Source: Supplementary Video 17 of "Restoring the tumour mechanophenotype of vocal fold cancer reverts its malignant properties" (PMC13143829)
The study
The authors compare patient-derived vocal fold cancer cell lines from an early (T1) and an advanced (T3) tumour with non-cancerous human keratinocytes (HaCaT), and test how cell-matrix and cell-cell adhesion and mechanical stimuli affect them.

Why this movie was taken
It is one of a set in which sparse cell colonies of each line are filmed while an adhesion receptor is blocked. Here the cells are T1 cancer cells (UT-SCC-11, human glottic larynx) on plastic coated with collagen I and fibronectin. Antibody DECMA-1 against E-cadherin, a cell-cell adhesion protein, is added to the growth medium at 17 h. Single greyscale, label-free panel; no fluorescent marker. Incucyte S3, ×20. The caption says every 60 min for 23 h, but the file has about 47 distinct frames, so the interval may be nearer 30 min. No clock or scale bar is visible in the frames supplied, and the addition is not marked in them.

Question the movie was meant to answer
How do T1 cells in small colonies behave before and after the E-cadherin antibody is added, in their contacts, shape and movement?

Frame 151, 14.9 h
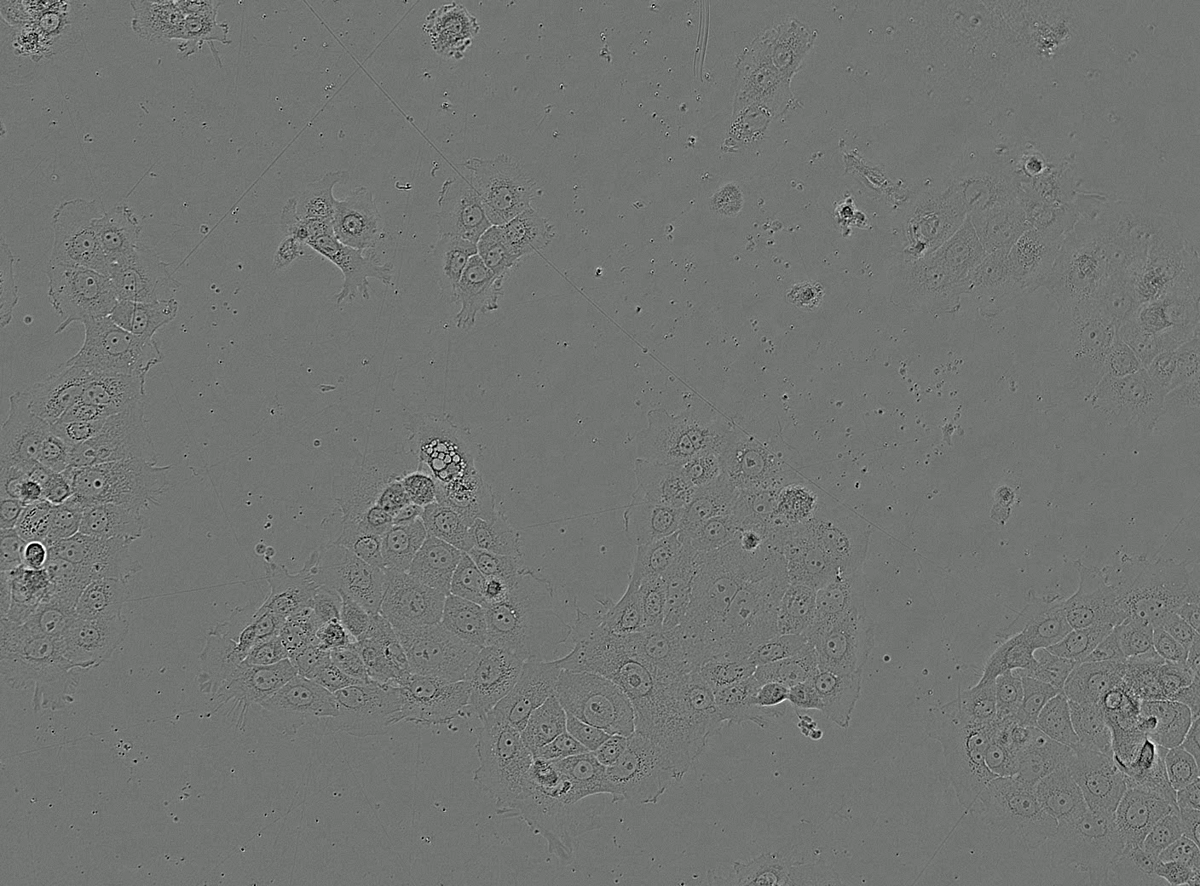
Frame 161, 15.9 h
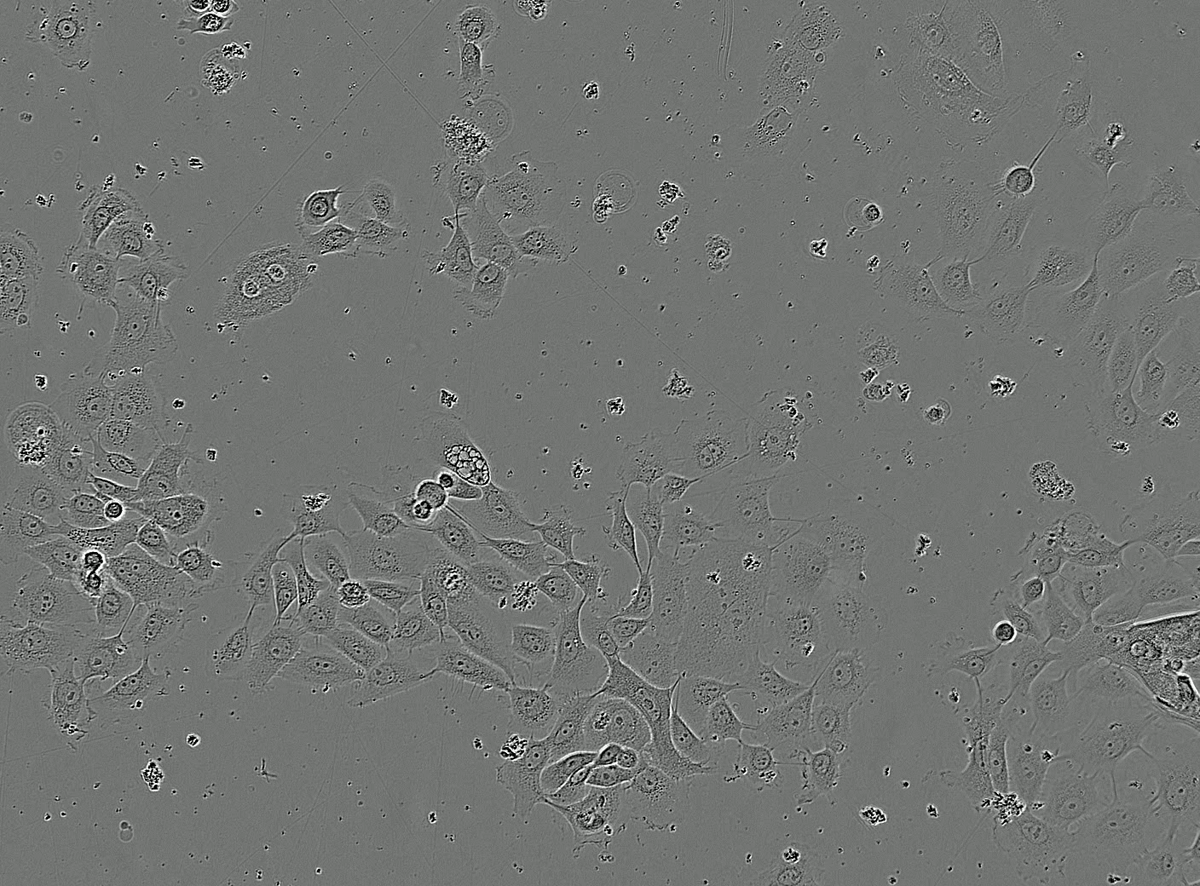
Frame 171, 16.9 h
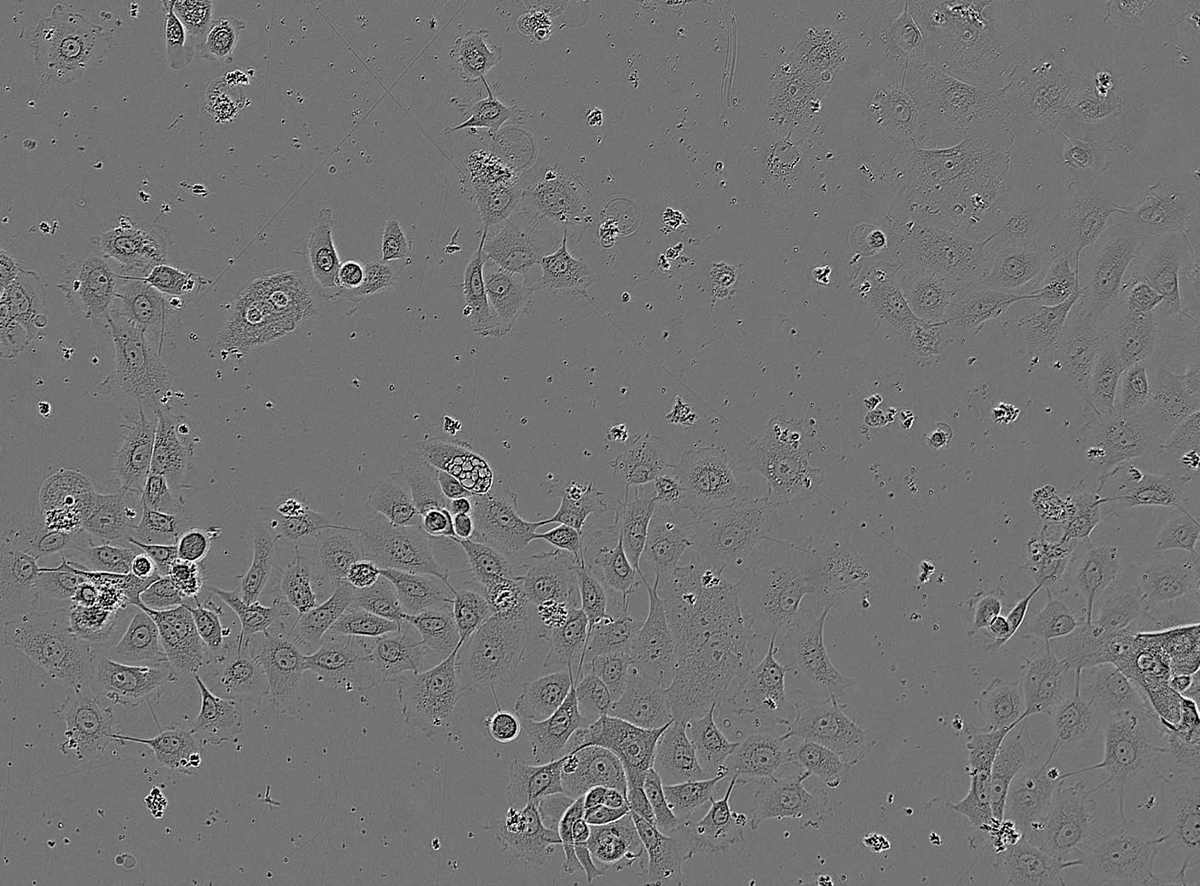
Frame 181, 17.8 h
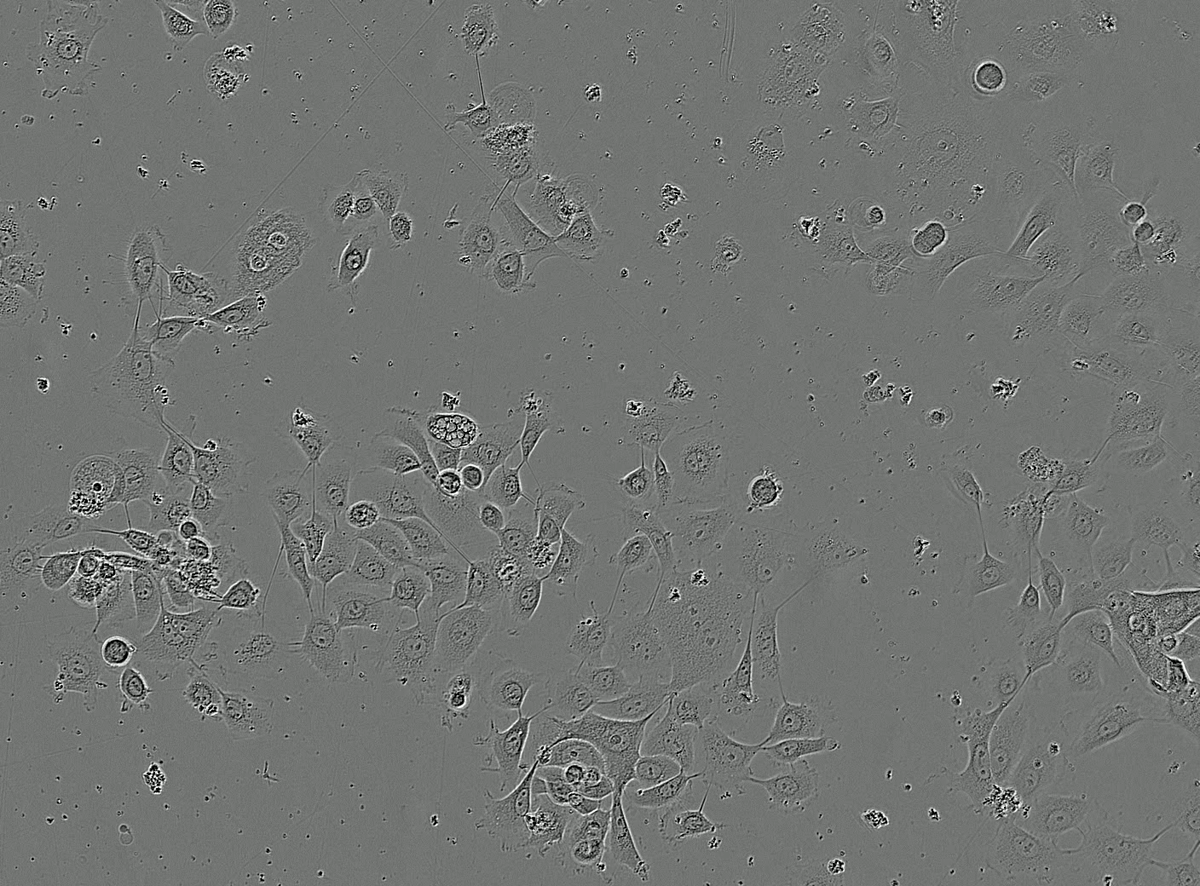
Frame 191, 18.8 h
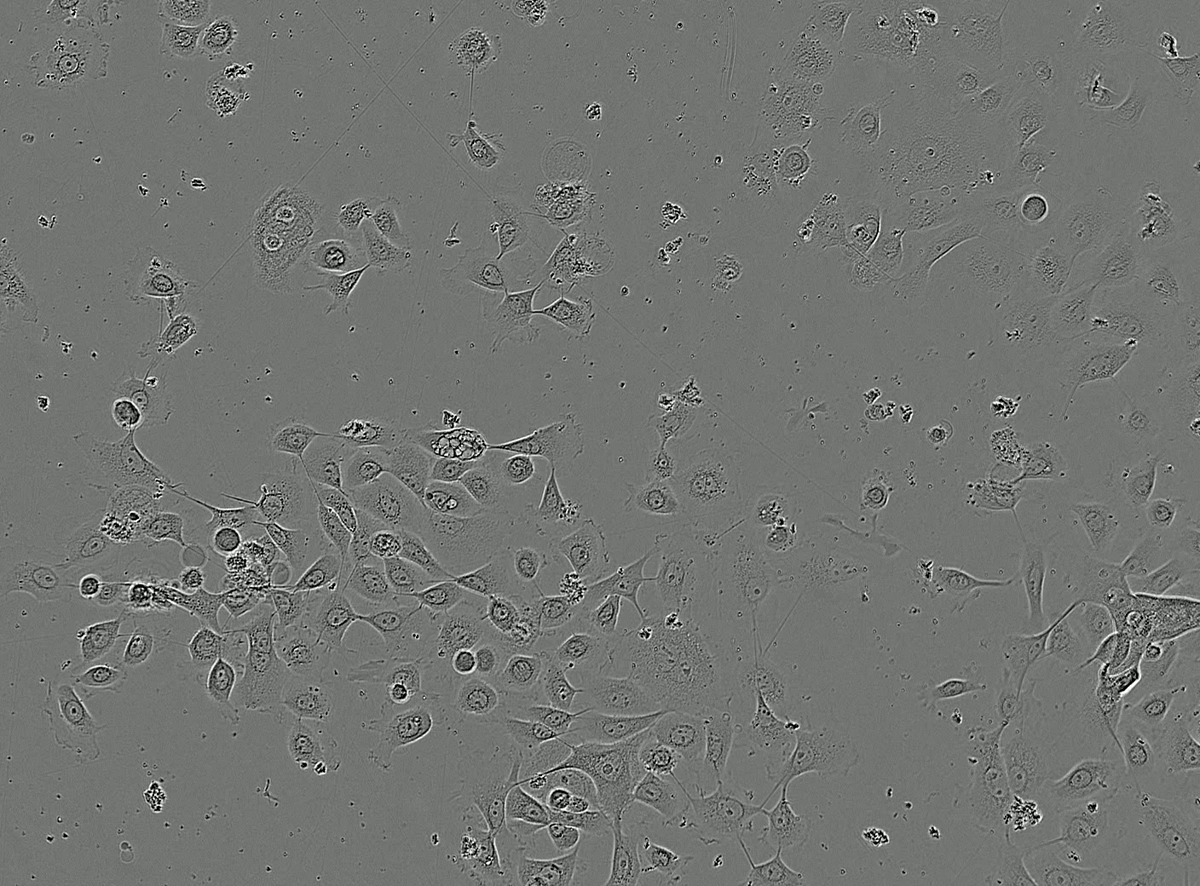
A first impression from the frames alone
Cells lose spread area and broad lamellae at the addition step, so matrix spreading may not be spared. Seen: at 14.9 h cells are very flat, with wide, thin rim lamellae. From 15.9 h most cells look thicker and have stronger outlines, and by 21.8 h many cover clearly less area with only short fringes. This qualifies the notes' claim that matrix grip largely survives: cells stay attached, but spreading appears reduced. Inference: E-cadherin engagement or release could feed back on integrins, Rac or contractility. A lost pull from neighbours, a preservative in the antibody, or handling could also contract cells. Label-free contrast rises across the field at the same step, so part of the apparent thickening may be optical.

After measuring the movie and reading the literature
Scattered cancer cells look smaller in one region
After an antibody against the cell-cell glue E-cadherin is added, early-stage vocal fold cancer cells come apart and, in one of two regions measured, cover about half the area they did, but their broad edges also shrink after a different antibody and no control separates drug from handling.

What cannot be tested comes first. No IgG or vehicle movie of T1 colonies with a baseline is available, and there is no force, actin or integrin readout for this antibody. Cause and mechanism are therefore untested.

Before the antibody, T1 cells sit in flat islands with wide, faint rim sheets. In the first image after the step, those sheets are gone or short in both places inspected, gaps open inside the islands and many cells are elongated. The movie holds 23 images about an hour apart, so the change falls within one interval.

Contrast also jumps there, and clumped debris appears, so automatic covered area rises and is useless. Cell-free noise rises only 12% while field contrast nearly doubles, and plastic scratches look alike by eye. A change of optics alone is unlikely, though some of the contrast is debris.

Hand tracing gives a split answer. In the left/central colony the median cell falls from 1806 px2 (n=8) to 1359 in the first image (n=12, not significant), then 745, 749 and 884 (n=13, 14, 18). Nuclear outlines there look about a fifth smaller (9 each). In the right island the median does not change, 1198 (n=10) to 1226 (n=14), and some cells stay wide at the end. So area falls in one of two regions, and the first reader's field-wide wording is too broad. Tracing was unblinded and leaves out fringes.

Other movies narrow it further. T1 cells given anti-alpha3alpha6 lose similar rims at the same step but stay a sheet; one traced outline shrank 21%. Rim loss is thus not specific to E-cadherin blocking. T3 with DECMA-1 points the same way as T1 but with only 4 and 8 cells. NC cells with DECMA-1 were, if anything, larger (n=9 each, p=0.16), which speaks against a reagent that shrinks every cell and against a general E-cadherin effect.

The plainest account is scattering: cells freed from neighbours pull in and move singly, plus rim retraction of unknown cause. Handling remains a live rival.

The paper reports scattering, elongation and movement for these videos and contrasts this with lamellipodia retraction under integrin blocking. Fig. 3 and Extended Data Fig. 4 show no DECMA-1 data. The nearest outside paper opened, PMC8732838, links E-cadherin dysfunction to integrin beta1 in stable mutants. What is left is small: rims retract here too, and area falls in one of two regions.

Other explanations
1. Handling, medium change or preservative as main cause, about 22%, and likely a contributor. For: same-step rim loss with a different antibody (1 movie); new clumped debris by eye in 3 of 3 DECMA-1 movies and not in the 1 anti-alpha3alpha6 movie opened, so the DECMA-1 preparation or handling differed. Against: NC cells (9 traced) did not shrink, but they are another line. The deciding test (IgG/vehicle colony movie) does not exist here.
2. E-cadherin feeding back on integrins, Rac or contractility to lower matrix spreading (first reader), about 8%. For: area fell in 1 of 2 regions after separation. Against: cells stay attached, some remain wide and flat at 23 h, right island unchanged, NC not smaller. No paxillin, active integrin or traction data for this condition.
3. Optical or sampling effect as the whole story, about 10%. For: contrast rises at the step in 4 of 4 addition movies (main 21.9 to 41.6; NC 24.5 to 42.0; T3 31.9 to 46.2; T1 alpha3alpha6 21.0 to 29.2); region choice and border visibility bias tracing; one of two regions null. Against: cell-free noise barely changes and rims move to new positions.

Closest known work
Nearest opened: PMC13143829 (source; passages): the same movies, reports scattering and elongation; what is left is rim loss under DECMA-1 as well and a smaller cell area in 1 of 2 T1 regions.
PMC8732838 (opened, passages): E-cadherin-mutant gastric cancer cells with altered matrix attachment and traction through integrin beta1; same theme, but stable mutants and towards more matrix engagement on suitable matrix.
PMC5294416 (opened, passages): DECMA-1 abolishes cell contact in mouse stem cells; same reagent, no spread area in the passages.
PMC7140442 (opened but only reference list returned; abstract): EGF-driven junction loss with edge changes; different trigger.
PMC3055898 (abstract only): cadherin engagement suppresses Rac1 in MDCK cells.
PMC8225821 (abstract only): desmoglein-2 loss increases spread area, opposite direction.
These searches found no spread-area measurement after acute DECMA-1 in laryngeal cancer cells; the search was limited.

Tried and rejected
Automatic covered area: follows contrast and debris; it rose rather than fell. Phase correlation between images: shows plate repositioning, not usable for the debris-changed step. IgG monolayer as control: no baseline. Purely optical account: unlikely given near-stable cell-free noise. Field-wide area loss: rejected, right island median unchanged. Shrinkage complete in the first image: rejected, p=0.31. Shrinkage common to all lines: rejected, NC not smaller.

